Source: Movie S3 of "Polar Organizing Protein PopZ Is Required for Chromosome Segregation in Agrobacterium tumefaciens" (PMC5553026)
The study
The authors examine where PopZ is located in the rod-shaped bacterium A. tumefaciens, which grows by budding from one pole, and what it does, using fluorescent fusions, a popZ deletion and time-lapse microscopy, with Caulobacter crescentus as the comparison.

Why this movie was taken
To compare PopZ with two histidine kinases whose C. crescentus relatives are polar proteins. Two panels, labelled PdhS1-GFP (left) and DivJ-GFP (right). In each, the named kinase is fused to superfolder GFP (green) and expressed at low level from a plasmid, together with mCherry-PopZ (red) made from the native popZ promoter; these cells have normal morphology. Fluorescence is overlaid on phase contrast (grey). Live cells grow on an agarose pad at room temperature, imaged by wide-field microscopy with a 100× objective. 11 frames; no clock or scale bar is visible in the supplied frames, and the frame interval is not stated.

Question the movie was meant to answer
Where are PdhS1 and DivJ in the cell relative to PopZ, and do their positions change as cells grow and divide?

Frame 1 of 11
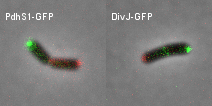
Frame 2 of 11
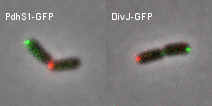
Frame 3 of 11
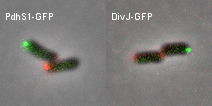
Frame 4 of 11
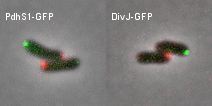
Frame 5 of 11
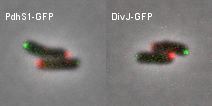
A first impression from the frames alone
The half that held polar PopZ takes most of the division-site PopZ in every division that can be scored. In frames: in all four scorable divisions the bright mCherry-PopZ focus ends up on the half whose tip carried the cap. The sister starts with little or none and builds a focus one or more intervals later. Knowledge: relocation of PopZ from growing pole to division site is described; two equal new poles would be the simple expectation. Inference: PopZ is probably recaptured after exchange between halves is already limited, so the two daughters begin growth with different amounts of polar scaffold.

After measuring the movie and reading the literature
One daughter inherits most of the polar scaffold
When these budding bacteria divide, the half that carried the scaffold protein PopZ at its tip kept most of it in 8 of 9 divisions that could be scored, which the source paper already reports, while one cell in the paper's own movie shared it about equally.

Agrobacterium grows from one pole and PopZ sits there. At division PopZ leaves and reappears at the pole made by the septum. The reader claimed that the half that carried the cap takes most of it in all four scorable divisions. I find 3 of 3 clean divisions in this movie, with one confounded and one unscorable: 4944 vs 1784 in the PdhS1 founder at frame 4, 4226 vs none detected in the DivJ founder at frame 4, and 4822 vs 2298 in the later DivJ division. The fourth case, the PdhS1-inheriting daughter, overlaps a neighbour that divides and loses its own cap at the same place and time. The DivJ sister at frame 11 already has a clear focus, so 'little or none' is too strong.

In the three other PopZ movies, 5 of 6 scored divisions agree, making 8 of 9 overall.

This is not new. The source paper says that one daughter inherits the bright focus and the other slowly builds one. It reports that photoconverted PopZ moved 99% to the new pole and was never seen to enter the other daughter, times the two sister types, draws this in its model and shows what appear to be these cells in Fig 3A-B.

The mechanism, recapture after the halves stop exchanging contents, is untested: no movie or figure measures exchange. Indirect evidence is mixed. Diffuse PopZ is 36 vs 13 between halves of the PdhS1 founder and becomes unequal in S2 left as its cap disperses. But the DivJ founder shows no difference, and S2 right is unequal long before it separates. Halo from bright foci may contribute.

The one point worth keeping is the exception. In S2 right, PopZ gathers at the plane while the halves are joined, then gives two similar foci (6425 and 6306 at frame 7) as the old cap empties. Total red does not step up, and the unclipped flanks of the foci are similar, which favours sharing over sudden synthesis. S8 lower is intermediate. This fits poorly with the statement that such PopZ is wholly partitioned. But it is 1 of 9, the foci are clipped, molecules were not traced, and S2 left, where PopZ also reaches the plane before separation, goes to one half.

Verdict: real and already published, with an untested mechanism and one unresolved exception.

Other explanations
1. Recapture is aimed at the cap half's own new pole, not gated by septum closure. For: S2 left shows PopZ at the plane one frame before separation, then entirely on the cap half. Against: S2 right shares it. About 30%; not separable from closure gating with these data.
2. Independent synthesis makes both foci. Against: photoconversion; cap loss coincides with new-pole gain. Under 5% for the cap half; the paper's explanation for the sister.
3. Overlap, focus or clipping artefact. For: PdhS1 f9-11 overlap; clipped foci. Against: same direction in separate cells and movies. Under 5% as the general cause, but it removes one of the reader's four cases.
4. Random split. Against: 8 of 9 here plus the paper's photoconversion cells. Under 2%.

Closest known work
PMC5553026 (opened; the source) is the nearest: the same unequal inheritance, with photoconversion and timing statistics. Left as new: only the reader's exchange idea (untested) and one near-equal cell.
PMC5686542 (opened, passages only): PopZ at the growth pole and new growth poles at division sites; the passages read do not measure partition between sisters.
PMC4577194 and PMC5553032: tried, not in the open collection, not read.
PMC10127582 (abstract opening only, not opened): Caulobacter PodJ and PopZ at the new pole; different organism, bipolar pattern.

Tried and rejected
Random partition; general focus artefact. Scoring the lower PdhS1 division and the later S4 divisions: rejected for overlap. Diffuse red as proof of closed compartments: rejected, because DivJ shows no difference and S2 right differs long before separation. A rule that earlier midcell arrival means more sharing: not upheld by S2 left.

